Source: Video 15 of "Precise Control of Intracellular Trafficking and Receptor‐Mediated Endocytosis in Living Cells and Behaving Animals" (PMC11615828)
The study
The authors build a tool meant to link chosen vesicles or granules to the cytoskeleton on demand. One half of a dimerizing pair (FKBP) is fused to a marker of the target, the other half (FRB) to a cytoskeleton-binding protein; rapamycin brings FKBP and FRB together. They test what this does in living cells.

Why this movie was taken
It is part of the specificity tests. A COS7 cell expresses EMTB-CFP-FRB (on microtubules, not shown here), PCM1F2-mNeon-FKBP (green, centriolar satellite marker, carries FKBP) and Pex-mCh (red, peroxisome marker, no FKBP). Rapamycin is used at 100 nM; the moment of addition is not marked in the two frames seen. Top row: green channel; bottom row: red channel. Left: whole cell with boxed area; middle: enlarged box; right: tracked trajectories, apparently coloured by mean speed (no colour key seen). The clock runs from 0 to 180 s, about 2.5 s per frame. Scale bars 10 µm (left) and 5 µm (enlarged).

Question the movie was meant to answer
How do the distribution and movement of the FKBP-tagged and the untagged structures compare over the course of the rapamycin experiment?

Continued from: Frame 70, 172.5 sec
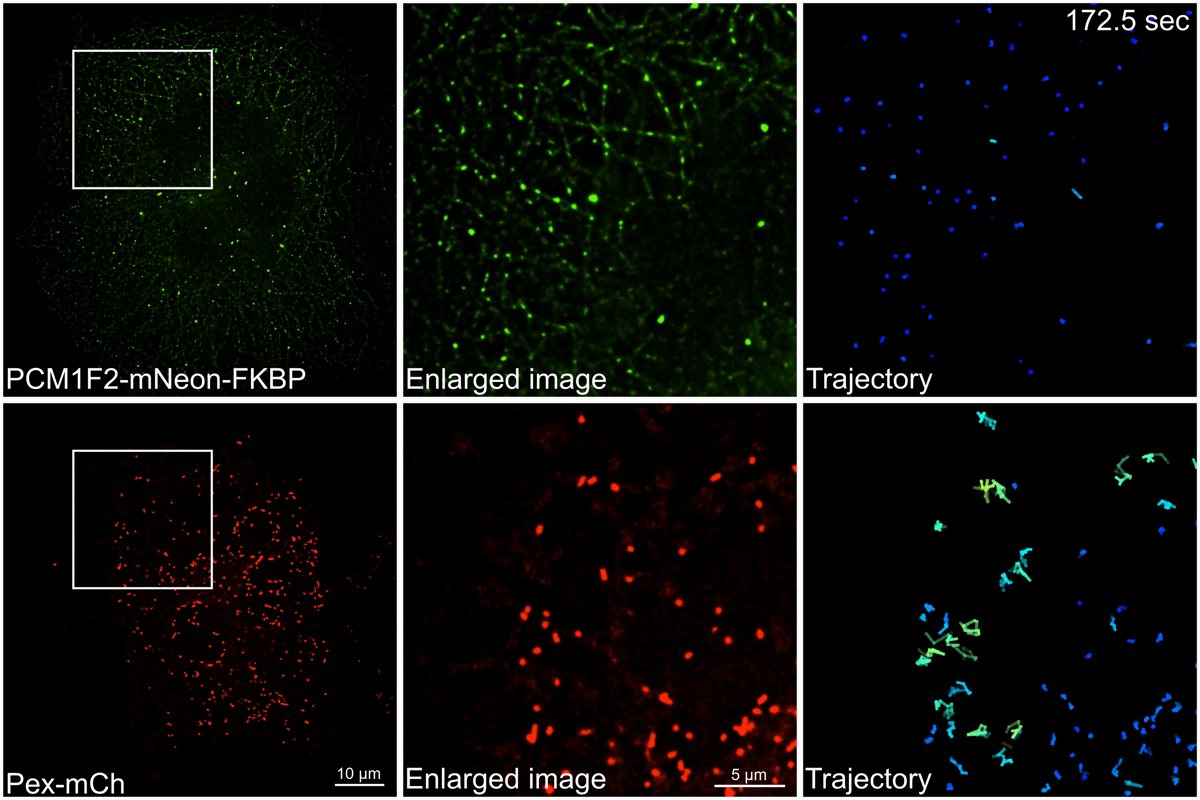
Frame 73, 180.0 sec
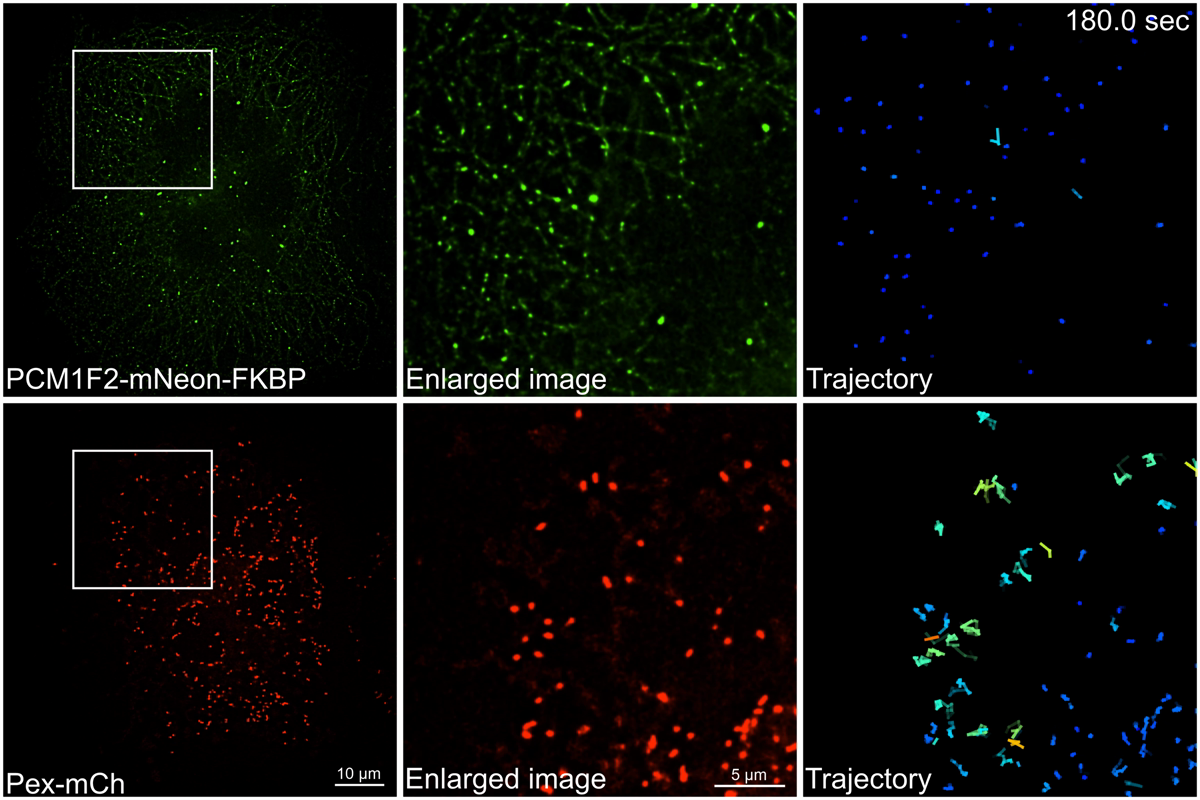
Rapamycin tethering persists to the end of the record, 90 s after addition. Satellites remain beaded along PCM1F2-lined filaments, and the bulky ones beside and over the dark nuclear area hold within about 0.1 µm. The fast track from 167.5 s never lengthens, which favours a mislink or lost spot. The small satellite first tracked at 170 s gains a bent step of about 1 µm by 180 s; it could be a weakly tethered granule or a jump between neighbouring beads.

Untagged peroxisomes still move. One peripheral peroxisome shifts about 1.5 µm by 175 s (near 0.6 µm/s), then drifts partly back; in the trio, two in contact part to about 1.7 µm and then draw closer. Crowded ones jiggle.

In this cell, FKBP-tagged satellites went from stop-and-go motion to being held in place within about 15 to 20 s of addition, their typical step falling roughly tenfold, from 0.5 to 0.05 µm. Granules were caught where they lay, although part of the pericentrosomal PCM1F2 pool shifted onto filaments farther out as this happened. Peroxisomes kept their scatter, and their steps were nearly unchanged. This supports selective capture by EMTB, although the microtubules are not shown.

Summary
Centriolar satellites and peroxisomes share this COS7 cytoplasm. Before rapamycin (0 to 90 s), satellites moved in a stop-and-go way: small granules rearranged at almost every 2.5 s step, bulkier ones shifted 1 to 2 µm between pauses, and one small satellite ran about 3.5 µm inward with a pause, probably pulled by dynein. Peroxisomes jiggled in the crowded centre and ranged farther at the periphery. Rapamycin, labelled at 90 s, should bridge FKBP on PCM1F2 to FRB on microtubule-bound EMTB. Small satellites sharpened at 102.5 s and lined up as beads on radiating filaments from 105 s. Their typical step fell from about 0.5 µm to below 0.1 µm by 107.5 s, and stayed near 0.05 µm to 180 s, apart from rare short tracks. As this happened, PCM1F2 haze faded and the pericentrosomal pool dimmed by about a quarter while the periphery gained, at constant total signal. The tethered granules then gathered neither inward nor outward, as expected of a tether without motor activity. Many weak bridges probably overpowered the motors. Peroxisomes kept their scatter and movement.

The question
The movie answers this clearly for this one cell. FKBP-tagged satellites changed from scattered, mobile granules (0 to 102.5 s) to beads fixed along filaments (by about 110 s), and their tracks shrank from zigzags and runs to slow dots. Untagged peroxisomes never formed filaments. Peripheral ones stepped about 0.3 µm per 2.5 s before and 0.26 to 0.29 µm after; their 10 s displacement was somewhat smaller afterwards (about 0.4 against 0.56 µm), a change too small to separate firmly from chance. Restraint therefore followed the FKBP tag, arguing against general arrest by the drug, though not excluding a mild effect on peroxisome range. Microtubule attachment is inferred, because EMTB is not shown. Crowded peroxisomes barely moved at baseline, so the peripheral ones carry most of the evidence. No vehicle control appears here; in companion movies of the study, FKBP-tagged vesicles keep moving after DMSO, and PCM1F2 stalls while untagged TGN38 vesicles move on.

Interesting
1. PCM1F2 haze and the pericentrosomal pool dim as filaments appear, while the cell's total signal stays constant. EMTB may capture dispersed PCM1F2 as well as granules, so the tool could deplete a soluble pool and draw satellite protein away from the centrosome. I am confident of the change and fairly confident that it is transfer and not bleaching, less so of the source. Photobleaching recovery before and after rapamycin, with EMTB imaged, would test this.

2. Bulky satellites touch, turn together and often separate at baseline, then stay compact when tethered. Satellite cohesion may exceed the tether's pull, and contact need not mean fusion. Confidence is moderate, because overlap in depth could mimic contact. Faster volumetric imaging, and bleaching half a granule, would help.

3. Peripheral peroxisomes are about three times more mobile per step than crowded central ones, before and after rapamycin. Crowding, organelle contacts or fewer engaged motors could confine the central ones; in other COS-7 cells about two thirds of peroxisomes associate with the ER (PMC5888202). I am confident of the difference in this cell, not of the cause. Depolymerising microtubules, or labelling ER and mitochondria while tracking peroxisomes, would separate these explanations.

